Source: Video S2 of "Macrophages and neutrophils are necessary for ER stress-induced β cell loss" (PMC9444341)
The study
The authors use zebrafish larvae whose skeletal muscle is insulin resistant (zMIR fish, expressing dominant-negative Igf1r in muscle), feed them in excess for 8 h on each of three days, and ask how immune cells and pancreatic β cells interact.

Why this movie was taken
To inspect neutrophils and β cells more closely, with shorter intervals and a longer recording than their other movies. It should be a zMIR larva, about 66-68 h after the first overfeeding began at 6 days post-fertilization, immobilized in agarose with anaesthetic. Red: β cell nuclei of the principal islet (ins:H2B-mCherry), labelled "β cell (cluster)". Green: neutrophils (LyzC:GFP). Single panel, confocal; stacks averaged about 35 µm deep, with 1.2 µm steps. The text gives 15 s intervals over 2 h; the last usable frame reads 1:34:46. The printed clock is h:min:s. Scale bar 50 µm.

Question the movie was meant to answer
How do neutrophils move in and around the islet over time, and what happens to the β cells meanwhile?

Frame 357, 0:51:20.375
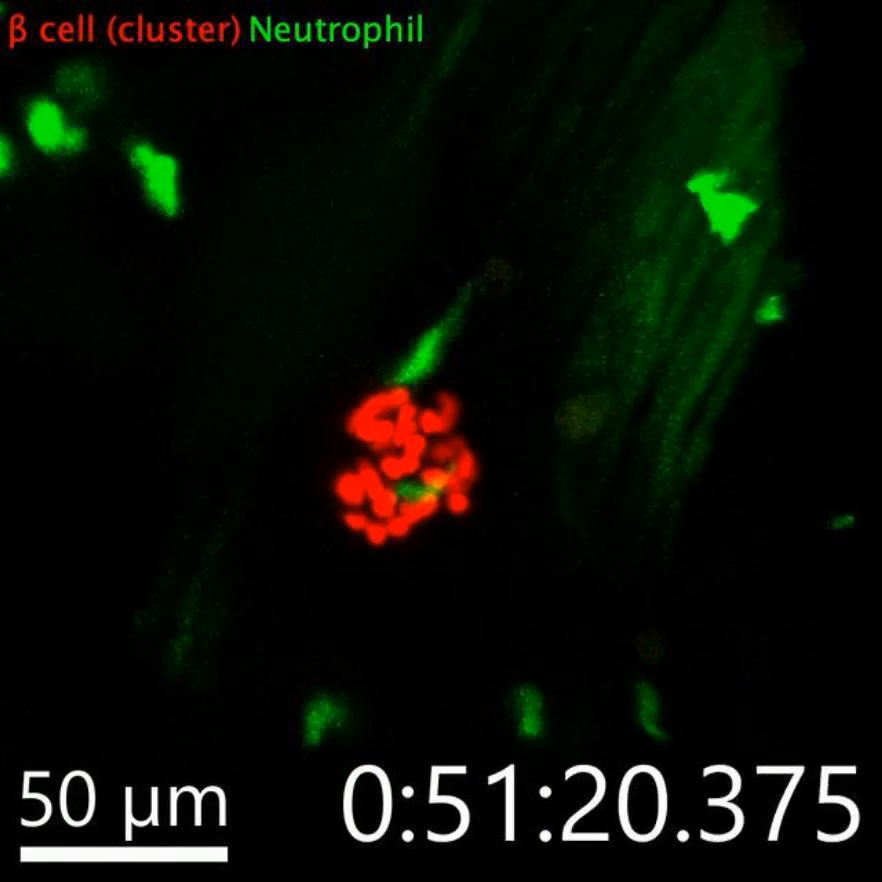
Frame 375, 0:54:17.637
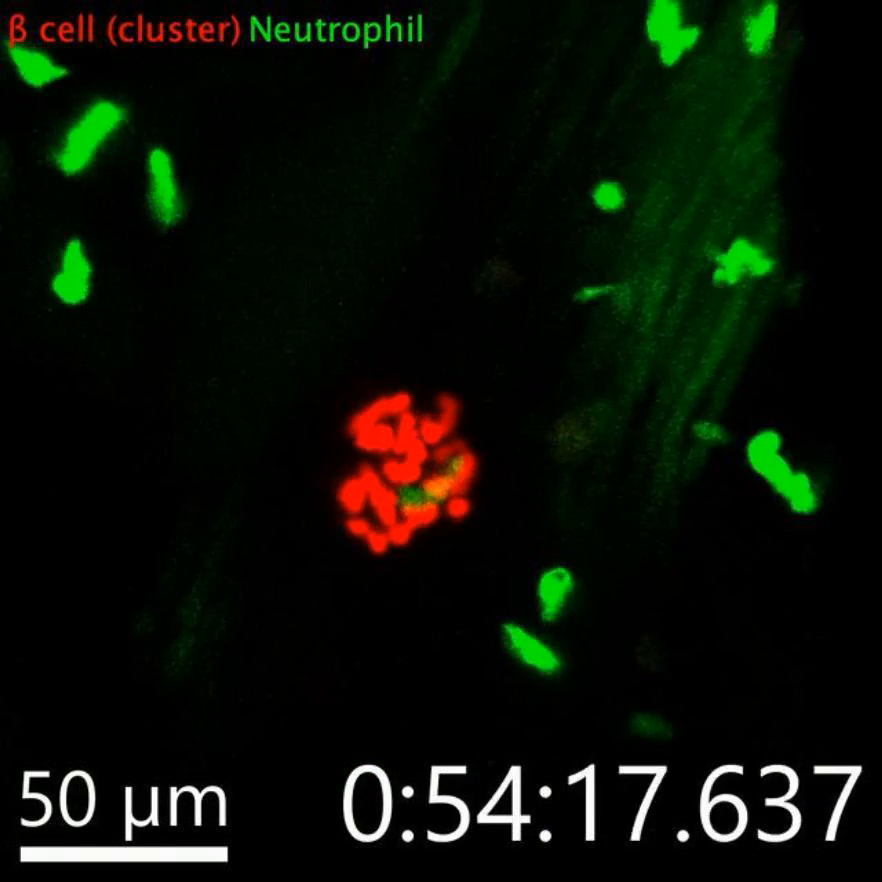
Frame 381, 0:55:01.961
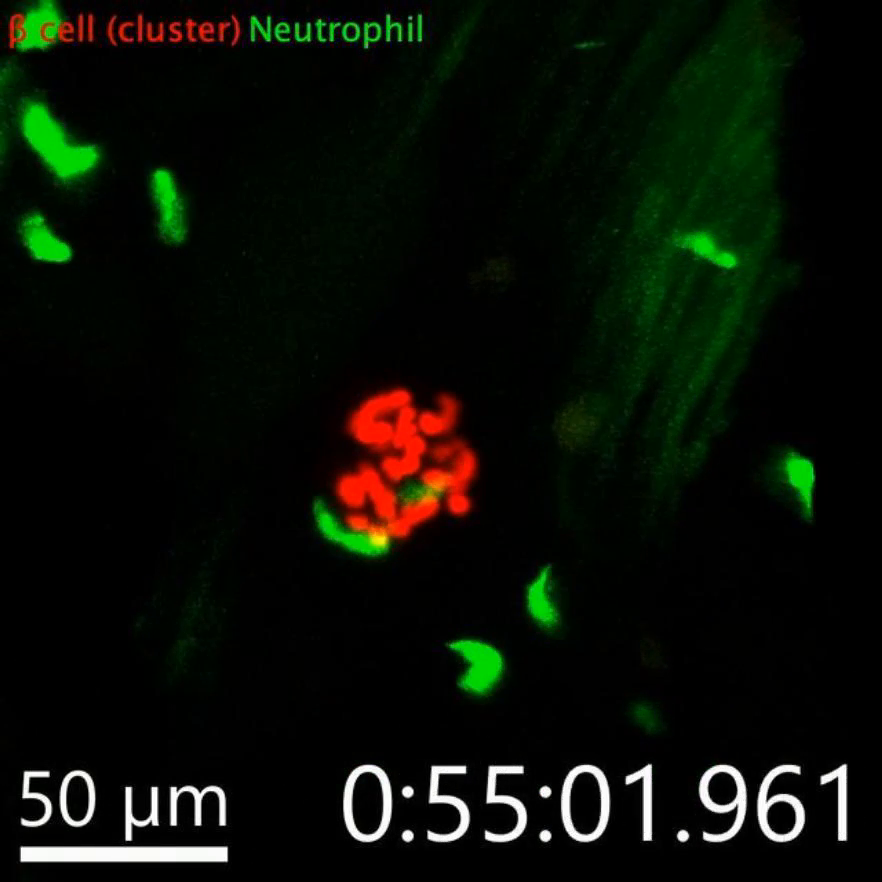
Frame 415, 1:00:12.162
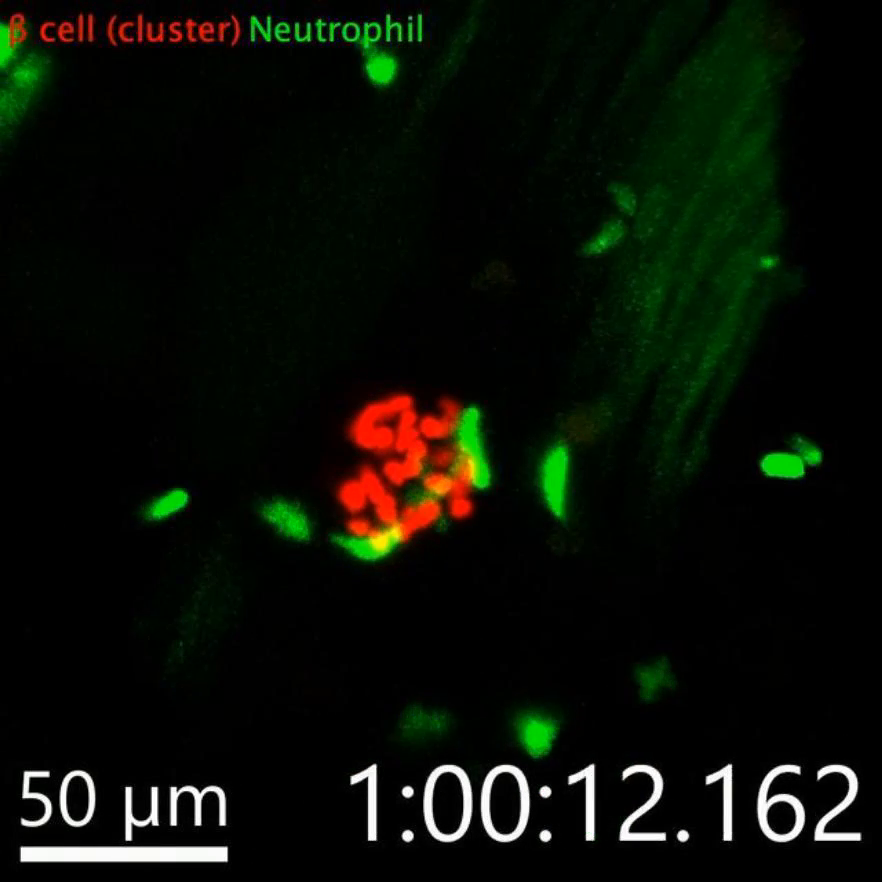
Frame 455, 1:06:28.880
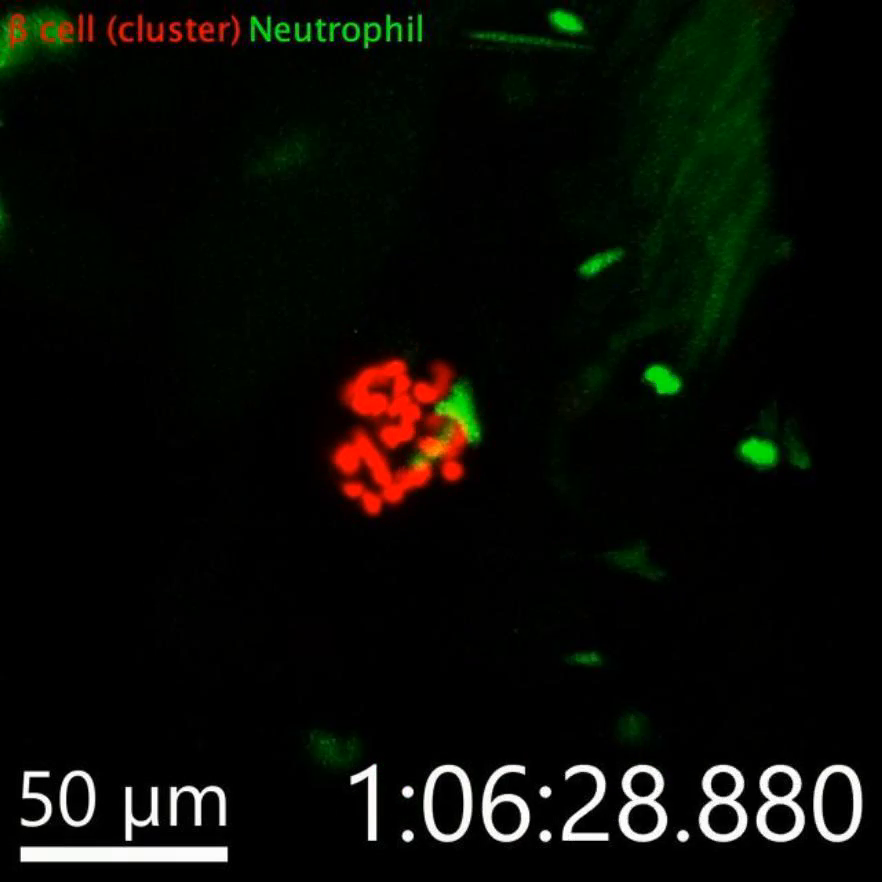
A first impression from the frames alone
One stalled neutrophil may plug an islet capillary, with other traffic using other paths. Seen: dim GFP stays in the gap at every sampled time from 0:46:54 to 1:13:02. In that time visitors appear at the lower margin, outer flank, shoulder and upper cluster. The bright continuous shoulder-flank-gap bands seen at 0:34:43 and 0:35:49 are not seen in the sampled frames. They return soon after release (flank/shoulder by 1:15:48, flank at 1:17:51 and 1:19:14). At 1:00:12-1:00:34 a bright rod lies outside the dim held GFP, so there are at least two parallel paths. The same gap was also held from 0:38:24 to 0:42:50, so it is a preferred stall site. Established: neutrophils can stall in capillaries and block flow in other organs. Inference: this could intermittently reduce β cell perfusion and nutrient sensing.

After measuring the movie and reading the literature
One lodged immune cell, one quiet islet route
In one overfed zebrafish larva a dim, presumed neutrophil stayed wedged among the insulin-cell nuclei for about 26 minutes, and no other neutrophil was seen running along that stretch until after it left, but the movie cannot show whether it was inside a vessel or blocked blood flow.

What is missing comes first. This movie has no vessel, plasma, red-cell or macrophage label, so plugging and cell identity cannot be tested. There is one hold in one larva, and the whole-movie chance test is not significant (circular shift p = 0.07).

What is seen is still clear. Neutrophils visit this islet constantly, most staying at one place for one or a few time points. One dim cell does not. It is absent at frame 323, in place at 325, and covers the same spot between β cell nuclei for 88 consecutive samples, about 26 minutes; the longest run elsewhere is 22. It creeps to the inner flank, at times withdraws its gap end or shows side arms, and leaves by the shoulder as a thin rod. Repeats were removed and drift corrected.

Bright bands along this segment occur in 0 of 88 samples during the hold and 46 of 221 outside. Without an earlier held cell that inflates the outside count, 22 bouts remain in 62 minutes, against none in the hold. When a bright cell is at the shoulder, a band accompanies it in 27 of 48 samples outside and 0 of 12 during the hold, though those 12 come from only 3 bouts.

Several results narrow the first reader's account. Bright cells overlapped the gap in six bouts, so only the flank-to-gap segment went unused. Outer-flank traffic did not rise, so rerouting is not shown. Arrivals elsewhere about halved, so a lull explains part of the emptiness. Bands returned about five minutes after release, not immediately.

That the channel is a capillary is inference. Endothelium lies in a nuclear gap of another zMIR larva, and a title card describes neutrophils in vessels. Nine of 28 band endings are abrupt, but movement goes both ways. Blood flow, perfusion and nutrient sensing are untested. The main rival is a dim macrophage: the lysC reporter marks some, and the paper gives macrophages about 20 minutes in the islet.

The paper reports hotspots and visit counts and could not determine exit points; the text and figures read give no dwell time for neutrophils and no exclusion. The nearest opened work is neutrophil retention with lost perfusion in infected skin capillaries, then lung. New here is one possible case inside a living islet. Tracer flow through the segment, with macrophages and vessels labelled, would decide it.

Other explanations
1. Low-LyzC macrophage or other myeloid cell at a hotspot, about 25%. For: dim, slow, long-lived, branched at 399-447; paper gives macrophages about 20 min in the islet and 1-2 per islet at 66-68 h; S3D stay is similar; lysC reporter marks a subset of macrophages. Against: in place within one step, smooth for most of the hold, leaves as a thin rod. No macrophage label in this movie, so untested.

2. Extravascular neutrophil at a chemokine hotspot, with the empty segment due to a lull, about 20%. For: arrivals halved, p = 0.07; hotspot model. Against: 0 of 12 shoulder-bright samples had a band against 27 of 48, though those 12 are 3 bouts.

3. Artefact, about 2%. Repeats removed; same pixels dark at 315-323 and 503-511; object moves and leaves.

4. Masking by projection: unlikely, passing cells are about twice as bright.

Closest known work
Nearest opened: PMC4192594. Neutrophils crawl and are retained in mouse skin capillaries near S. aureus; capillaries holding them are generally unperfused and cell death rises. Same: deformed neutrophils retained in small vessels. Differs: vessels and perfusion labelled; infection; skin. Left as new here: a single long hold within a living islet, with an unused segment beside it (n = 1), not shown to be vascular.

PMC12077900 (opened): neutrophils retained in lung capillaries after kidney injury reduce flow. Lung, flow measured.

PMC7303150, PMC11710454 (abstracts only): neutrophils obstruct cortical capillaries in Alzheimer's model mice.

PMC6361155 (opened, only abstract passage returned): zebrafish islet inflammation with more visits and prolonged macrophage retention; no blockage mentioned there.

PMC1877083 (opened): lysC reporter marks a subset of macrophages and likely granulocytes.

Nine searches found no paper on neutrophils plugging native islet capillaries; that is limited to titles and abstracts.

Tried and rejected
Repeated-frame artefact: duplicates removed, hold persists. Cutoff choice: 0 bands at 150, 170, 190; 1 at 140. Earlier held cell inflating the outside count: removed, 22 bouts remain. Diversion: outer-flank and central bouts did not rise. Complete closure of the gap: 6 bouts overlap it. One-way flow: steps go both ways. Local β cell loss: red loss diffuse. Repeat elsewhere: labels do not allow it. Chance: circular shift p = 0.07; uniform-random bouts p = 0.0014 at cutoff 150, but that ignores clustering and the lull, so I do not rely on it.

